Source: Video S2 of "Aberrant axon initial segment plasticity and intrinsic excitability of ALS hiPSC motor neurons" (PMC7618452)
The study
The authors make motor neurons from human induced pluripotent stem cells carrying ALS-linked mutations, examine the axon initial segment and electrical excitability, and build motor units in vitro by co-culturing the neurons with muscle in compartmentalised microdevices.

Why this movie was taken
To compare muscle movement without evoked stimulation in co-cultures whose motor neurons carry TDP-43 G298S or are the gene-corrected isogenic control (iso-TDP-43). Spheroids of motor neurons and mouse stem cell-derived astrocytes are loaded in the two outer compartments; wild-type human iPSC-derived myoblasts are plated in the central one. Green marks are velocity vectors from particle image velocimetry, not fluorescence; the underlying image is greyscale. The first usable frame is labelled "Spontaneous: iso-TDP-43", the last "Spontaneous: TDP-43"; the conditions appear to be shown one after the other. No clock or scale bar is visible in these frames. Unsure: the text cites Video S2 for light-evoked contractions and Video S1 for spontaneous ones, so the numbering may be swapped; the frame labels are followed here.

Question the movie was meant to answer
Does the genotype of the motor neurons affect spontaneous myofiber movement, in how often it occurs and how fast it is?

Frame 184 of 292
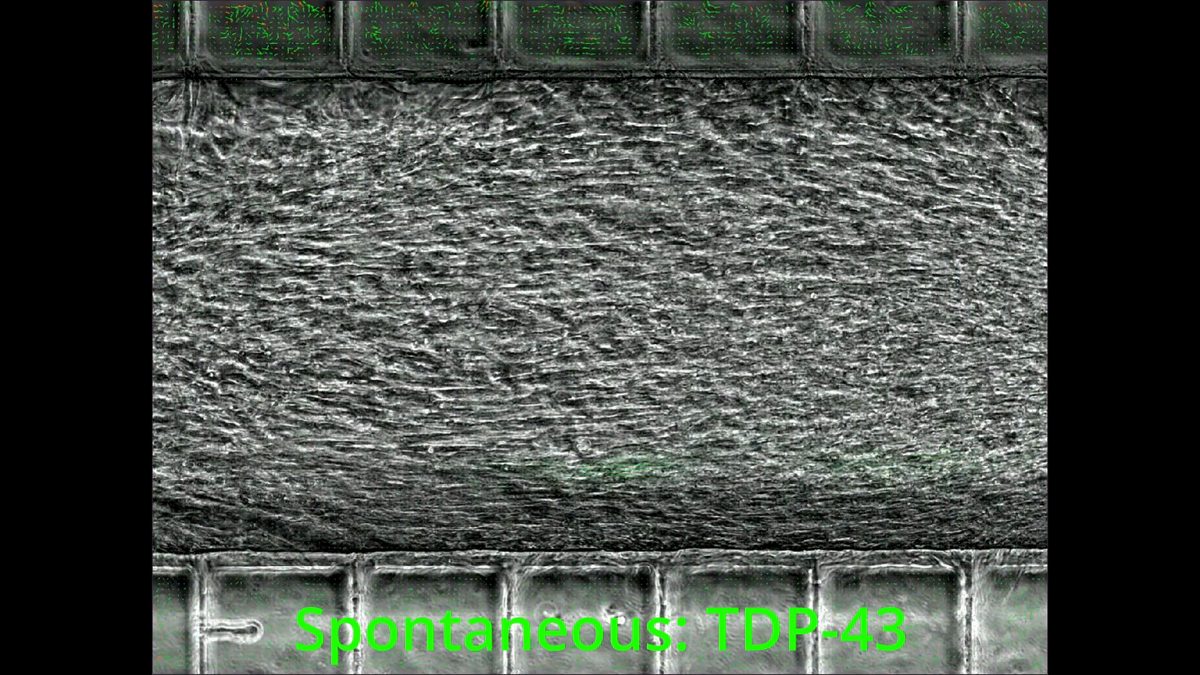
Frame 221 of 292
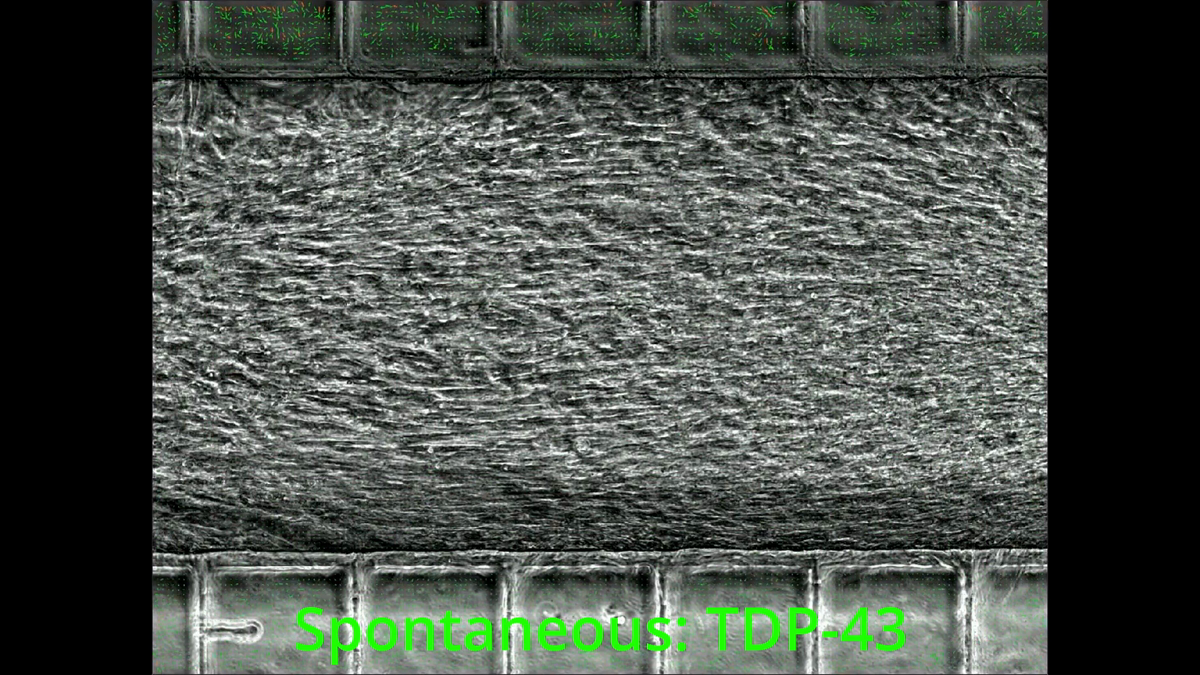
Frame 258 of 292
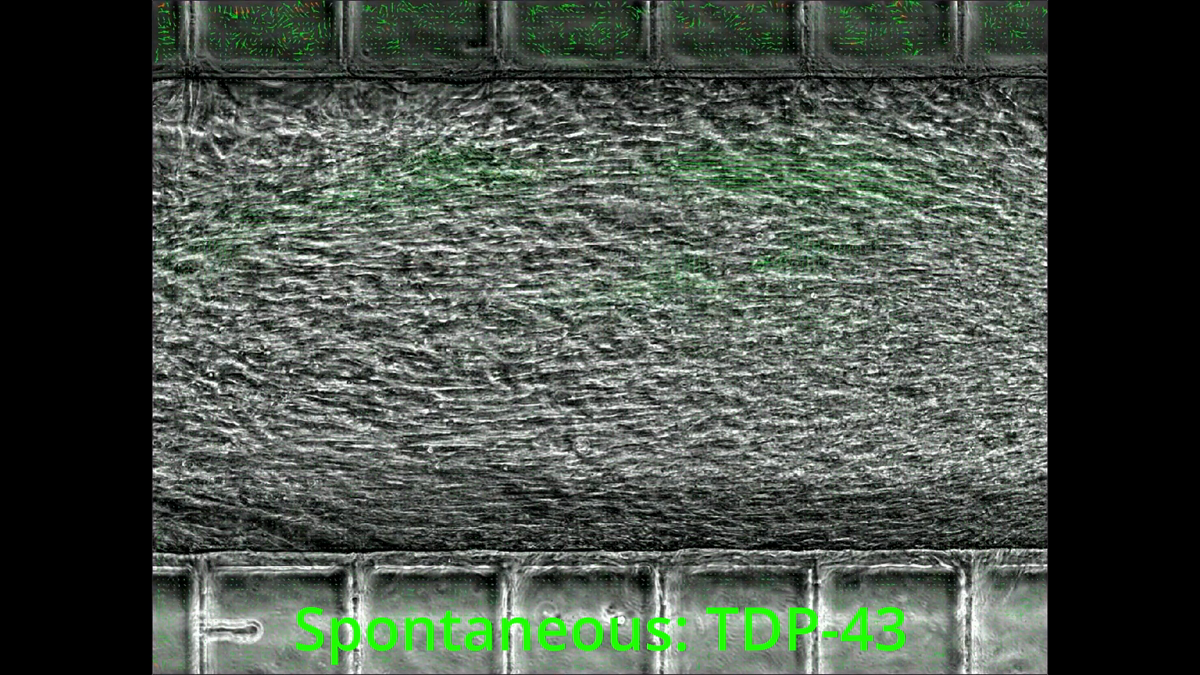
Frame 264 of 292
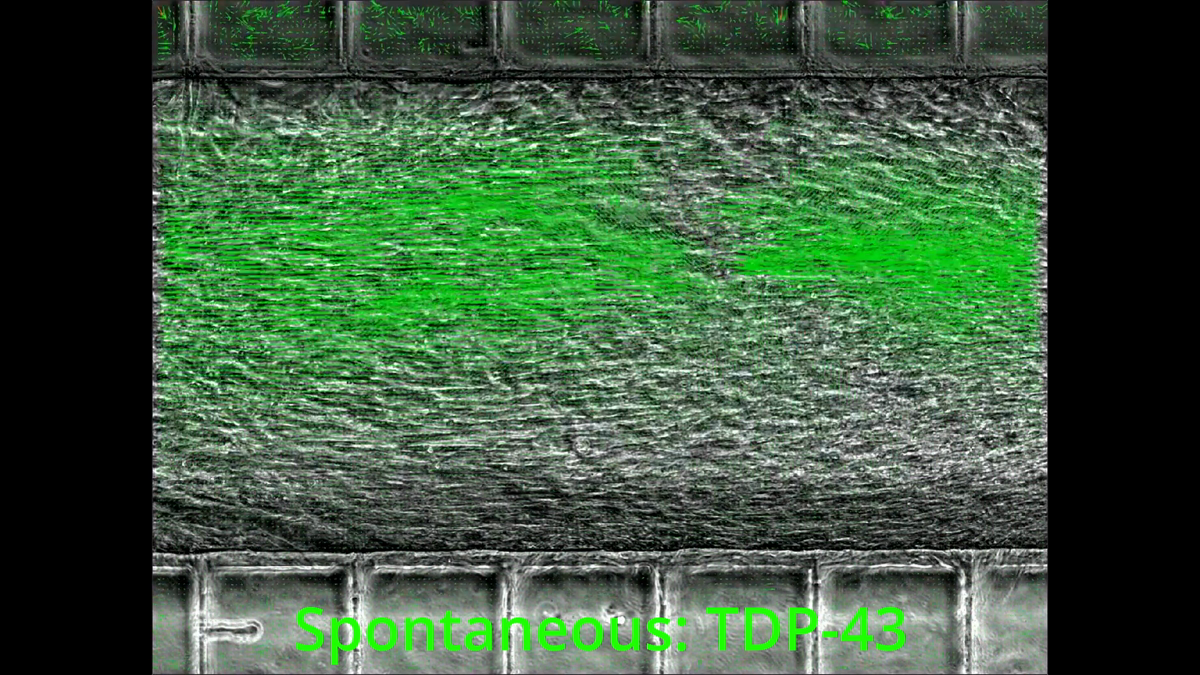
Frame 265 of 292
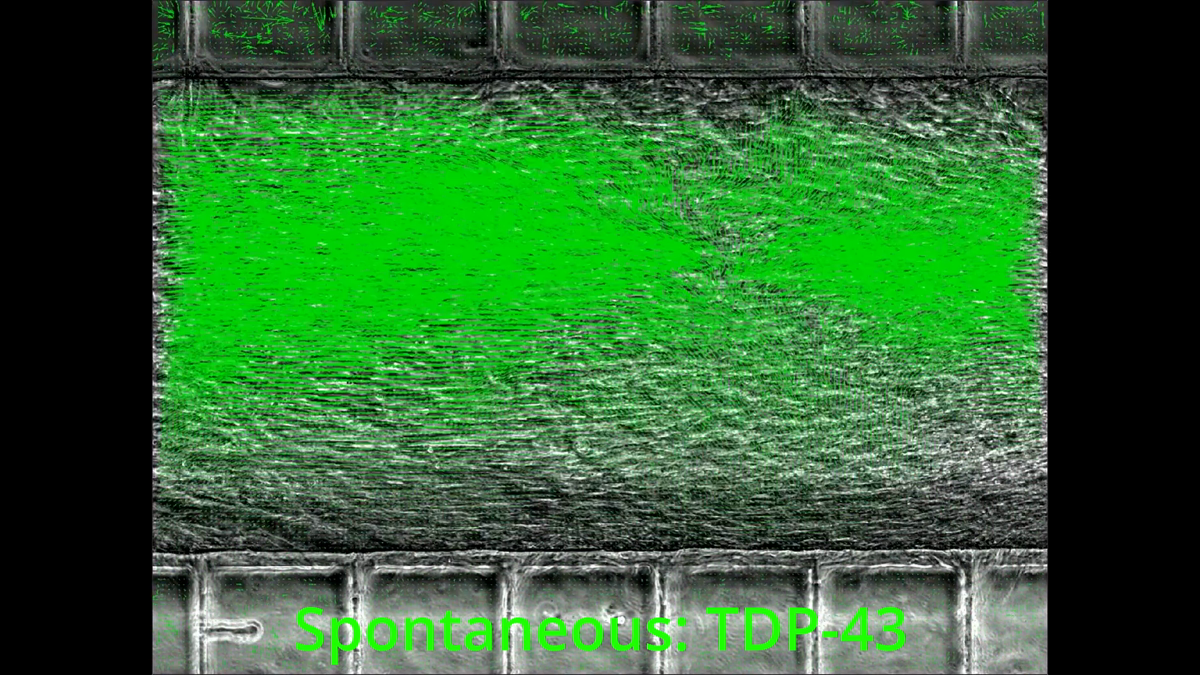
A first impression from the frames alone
Separate fiber groups contract one after another before two of them join in a near-global contraction. The frames show lower fibers twitching at 182 and 201, upper right fibers joining at 207, the central band at 246 and the upper arc at 254. The central band and arc then move together at 261, and most of the sheet shortens from 264. The large event therefore includes fibers that had just been active separately. Inference: motor neuron pools may be synchronising (recurrent excitation in the spheroids), or local contractions may raise excitability through stretch or residual calcium. A chance cluster is possible because only one near-global event is seen.

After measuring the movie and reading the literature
Small muscle twitches precede one sheet-wide contraction
In a single recording of lab-grown human muscle wired to ALS-mutant motor neurons, four bundles of fibers twitch in turn and two of them then pull together just before the only sheet-wide contraction, which shows an order of events but not that the twitches build up to it.

What cannot be tested comes first: this is one near-global contraction in one clip, the other movie could not be decoded, and no neuron was recorded. Whether local twitches lead to global contraction, and through what mechanism, is open.

The sequence itself is real. A strip near the lower wall twitches at 182 and again at 201-206, an upper-right bundle joins at 207, and after a quiet stretch a central oblique band contracts at 246 and an upper arc at 254. At 261 band and arc are active together: that vector map is close to the sum of their two earlier maps, with nothing from the lower or upper-right groups (R2 0.89). Within three frames most of the sheet is moving. Displacement, measured with the vectors masked, peaks at 271-272 at about 7 px from the left and 5 px from the right. The later green flash at 277 is relaxation.

So 2 of 4 earlier groups clearly rejoin. The lower strip moved under 1 px at 271, against nearly 5 px on each side of the central band, though its vectors at 265-277 are as strong as in its own twitches. Weak participation and drag by neighboring tissue both remain possible.

The clip also does not open at rest. At frame 148 the sheet is drawn in by almost 1 px and relaxes over about 100 frames while the walls hold still. I first read this as the tail of an earlier global contraction, because the map resembles the later one. A control undid that: an iso relaxation map resembles it equally well (0.78 against 0.76), and the lower half takes far more part in the opening map. An earlier contraction is possible, about 45%, but not shown.

My best guess, about 50%, is a motor neuron burst that recruits fiber bundles progressively. The paper's d-tubocurarine result makes nerve transmission necessary for spontaneous contraction in general. Coincidence stands at about 28% and muscle-side facilitation at 14%. The iso clip has local twitches and no global event, and the lower twitches led to none for over 50 frames, so a local twitch is not enough.

The paper averages velocity over the whole muscle compartment and shows no such order in the passages and figures I read. Published co-cultures go from single twitching myotubes to unified contraction over days, and cortical cultures have locally nucleated bursts. What is left as new is small: the order of fiber bundles within one recording.

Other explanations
1. Chance order of independent units. For: n=1; lower events and iso local events without a global event. Against: two specific bundles fire again together just before. About 28%.
2. Muscle-side facilitation (stretch, residual calcium). For: a coupled sheet. Against: arc and band contractions at 246-258 did not at once spread. d-tubocurarine block does not exclude it, because nerve-triggered twitches could still facilitate. About 14%.
3. Passive drag by a strong but local contraction. For: row-mean displacement falls smoothly from 6.6 px to under 1 px. Against: 264-265 is not a scaled 261 pattern, although overlay saturation weakens this test. As sole cause about 5%; likely contributes to area.
4. Artefact. Walls stable; the large contraction was measured apart from the vectors; known splice at 146/147 and repeated frames about every 6th. About 3%.
Separate question, why the TDP-43 clip opens relaxing: an earlier wide contraction (about 45%) or slow tension release or recovery after local contractions (about 55%). My map match failed its specificity control, so I withdrew the earlier 65%.

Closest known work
Nearest: PMC7599749 (opened at keyword passages). Human myoblasts with rat spinal explants; single myotubes twitch by day 3 and contract as a unified network by day 7; recovery from tubocurarine passes through irregular spasms. Same: local then unified, nerve-driven. Left as new: the order within one short recording, with two identified bundles re-firing together before the large event (n=1), in a TDP-43 co-culture.
PMC7064368 (opened): rhythmic spontaneous contraction of muscle strips; neural cultures progress from random spikes to synchronous bursts over days. No fiber-level order.
PMC3704913 (opened): bursts in cortical cultures are locally nucleated waves. No muscle.
PMC7198714 (opened): spinal network bursts need AMPA transmission and Hb9 interneurons could not start them; a caution for a purified motor neuron spheroid.
PMC9993083 (opened): protocol for this device, 5 s at 20 fps, compartment mean. PMC6516829 (opened) and PMC8442926 (opened): related co-cultures, no precursor sequence in passages read.

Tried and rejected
Earlier global contraction with the same footprint: the supporting map correlation failed its control (iso 0.78 against 0.76; row-profile correlation iso 0.79 against 0.64; lower/middle ratio 0.85 against 0.14), so it stays only a possibility. Exponential fit to the opening relaxation: tau 138 frames, offset -1.09, poorly constrained, not used. Strict masking returned no values in active bands; a looser mask recovered the large contraction at integer pixels. 277 as a second contraction: rejected, displacement is falling. Time-shuffle test: meaningless with one ramp. No times in seconds, since playback rate is not established. Video S1 could not be decoded.

